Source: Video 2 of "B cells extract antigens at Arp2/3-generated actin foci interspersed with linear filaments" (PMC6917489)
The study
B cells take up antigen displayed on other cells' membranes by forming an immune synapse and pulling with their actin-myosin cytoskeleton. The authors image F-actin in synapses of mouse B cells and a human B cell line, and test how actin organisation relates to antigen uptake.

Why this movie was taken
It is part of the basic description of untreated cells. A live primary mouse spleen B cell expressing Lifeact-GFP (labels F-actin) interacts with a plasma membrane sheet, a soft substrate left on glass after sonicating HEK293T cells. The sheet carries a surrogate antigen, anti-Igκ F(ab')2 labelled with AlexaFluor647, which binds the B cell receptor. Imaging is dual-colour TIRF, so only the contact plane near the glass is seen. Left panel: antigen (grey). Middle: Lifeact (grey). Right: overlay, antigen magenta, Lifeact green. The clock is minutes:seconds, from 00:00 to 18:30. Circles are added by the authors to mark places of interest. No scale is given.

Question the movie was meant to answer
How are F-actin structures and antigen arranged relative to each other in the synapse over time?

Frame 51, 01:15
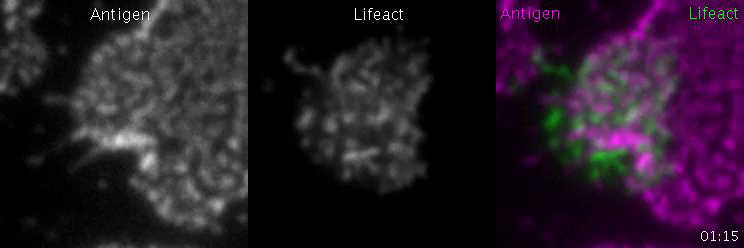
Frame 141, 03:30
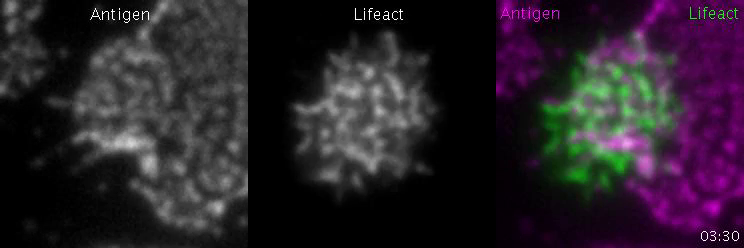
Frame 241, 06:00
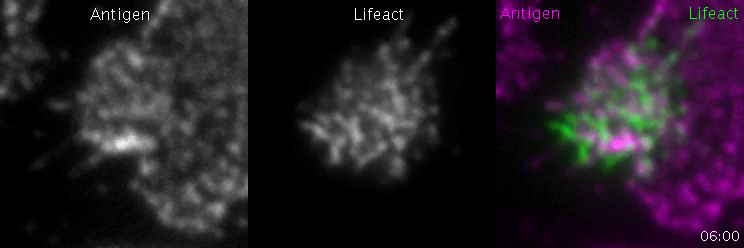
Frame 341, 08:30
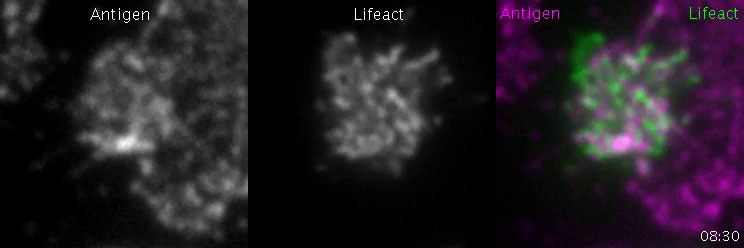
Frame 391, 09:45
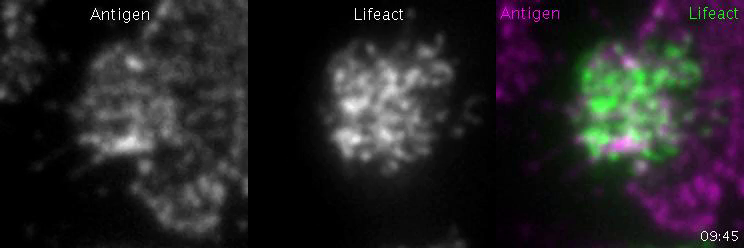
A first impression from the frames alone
The actin-antigen relation changes late: the bar is antigen-dominated for about 10 minutes, then is usually actin-rich. Seen: the overlay shows a largely antigen-only bar flanked by F-actin from about 01:15 to 12:00. From about 12:15 it is mostly double-positive, as band, mesh or focus, although the bar itself formed early. Inference: co-localisation may need maturation of the site, such as accumulated BCR signalling, recruitment of actin nucleators, or folds in the sheet that the cell can wrap. A single time-averaged correlation would hide this. The contact's shift, closer apposition, or rising Lifeact haze from neighbours could contribute.

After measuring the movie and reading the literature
Old antigen cluster gains lasting actin late
In one B cell, the core of the brightest antigen cluster had no more actin than its surroundings for about ten minutes and then, from about 10-14 minutes on, became a lasting actin-rich spot; only 2 of 12 antigen clusters present throughout did this, so age alone does not explain it.

This is one cell, and the cause cannot be tested in it: there is no membrane dye, no signalling marker and no second recording of this length. The test that could be run on the first reader's explanation, cluster age, came out against it.

A B cell touching a membrane sheet gathers antigen into a bright bar within about a minute. Local actin on the bar's core, relative to its surroundings and with haze removed, averaged 0.94 before about 12 min and 1.45 after 14 min. It exceeded 1.2 in 6 of 44 early and 17 of 19 late frames. Of 96 places across the contact, none off the bar core gained as much. The gain holds against places equally far from the contact edge, 0.94 to about 1.6. The statistics are moderate (circular p 0.01-0.06), and the rise spreads over about 10.5-14 min. The early bar was not free of actin, only ordinary, and part of the overlay's whitening is fading antigen.

The gain belongs to a place on the sheet: in cell-centred coordinates the best late spot is 1.18, against 1.39 on the sheet. But the cell did move, carrying the bar from its lower side to its left side, and one cell cannot exclude that as a contributor.

Of 12 antigen sites under the cell early and late, 2 gained and 10 did not, including other peaks along the bar. A cluster born at about 11 min was actin-rich within minutes. So age is not the rule. The two gaining sites have the strongest antigen of the 12, and three of the four strongest late actin sites sit on top-2% antigen. That pattern was noticed afterwards, one early-bright site does not follow it, and non-bar tracks show little link with brightness. Bar antigen did not fall faster than bleaching, so extraction is not shown.

The authors describe foci that 'transiently coincide' with antigen, citing this movie; all circles I detected are at 10:30 or later. Figure 1, Figure 4 and their supplements show no antigen-actin time course. On gels, actin patches and antigen appear together; on bilayers, actin accumulates at the outer edge as cells contract. A delay of about ten minutes followed by lasting enrichment was not found in limited searches. Other movies opened cannot test it.

Verdict: a confirmed late change at the core of one cluster, weakly at a second, in one cell; an extension of a known association, cause open.

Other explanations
1. Cell repositioning puts another part of the contact over the bar (about 25%). For: the bar moved from 30 px below the contact centre to 34 px left of it. Against: edge-matched and cell-frame controls do not reproduce the gain. Not fully excluded in one cell.

2. Chance clustering of stochastic foci at a noticed site (about 20%). For: one main site; circular p only 0.01-0.06; a site without strong antigen reached a persistent 1.32 at 11-16 min. Against: no other place among 96 grid sites gained as much, and successive frames at the core are nearly independent (lag-1 0.13 early, -0.25 late), so 17 of 19 is not one long event.

3. Closer apposition or sheet deformation brightening TIRF locally (about 10%, may add to the main reading). Untested: no membrane dye. Against as sole cause: displayed antigen falls while actin rises, though bleaching also lowers it.

4. Haze and bleaching whiten the overlay. True in part (haze 0 to about 19 grey levels, antigen about halved), rejected as the whole cause.

5. Maturation by age for clusters in general (below 5% in this cell): 10 of 12 old sites against.

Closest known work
Nearest: PMC6917489 (opened), same movie; reports transient, stochastic coincidence of foci and antigen clusters. Left as new: at one old cluster (weakly a second) the coincidence becomes lasting late, in 1 cell.

PMC6599028 (opened, passages): B cells on antigen gels; actin patches and antigen clusters appear together. Same: actin on antigen. Differs: no delay of about 10 min.

PMC3818172 (opened, passages): on bilayers F-actin partly overlaps BCR clusters, then accumulates at the outer edge as cells contract (about 7 min); N-WASP loss gives sustained overlap. Different time order and substrate.

PMC10715734 (opened, passages): N-WASP foci at contraction, about 2-4 min; not scored on old clusters.

PMC8236648 (opened, passages): germinal centre B cells, actin foci supporting signalling clusters; different cell type.

PMC12107191 (opened, passages): live antigen extraction; no actin time course on clusters in the passages read.

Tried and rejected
- Display and bleaching alone: local Lifeact ratio still rises.
- Rising haze: subtracted, the gain remains.
- Distance from contact edge: matched, gain remains.
- Cell-frame hot spot: weaker than the sheet-frame one.
- General age effect: 10 of 12 old sites without gain, rho -0.05.
- General antigen-brightness effect in non-bar tracks: little or none.
- Author circles: first removal failed (no rings found), its ratios are not used; redone in a check.
- Whole-contact antigen-actin correlation outside the bar: modest, 0.12 to 0.28, then back to 0.19.
- Videos 11 and 12 as replicates: too short.

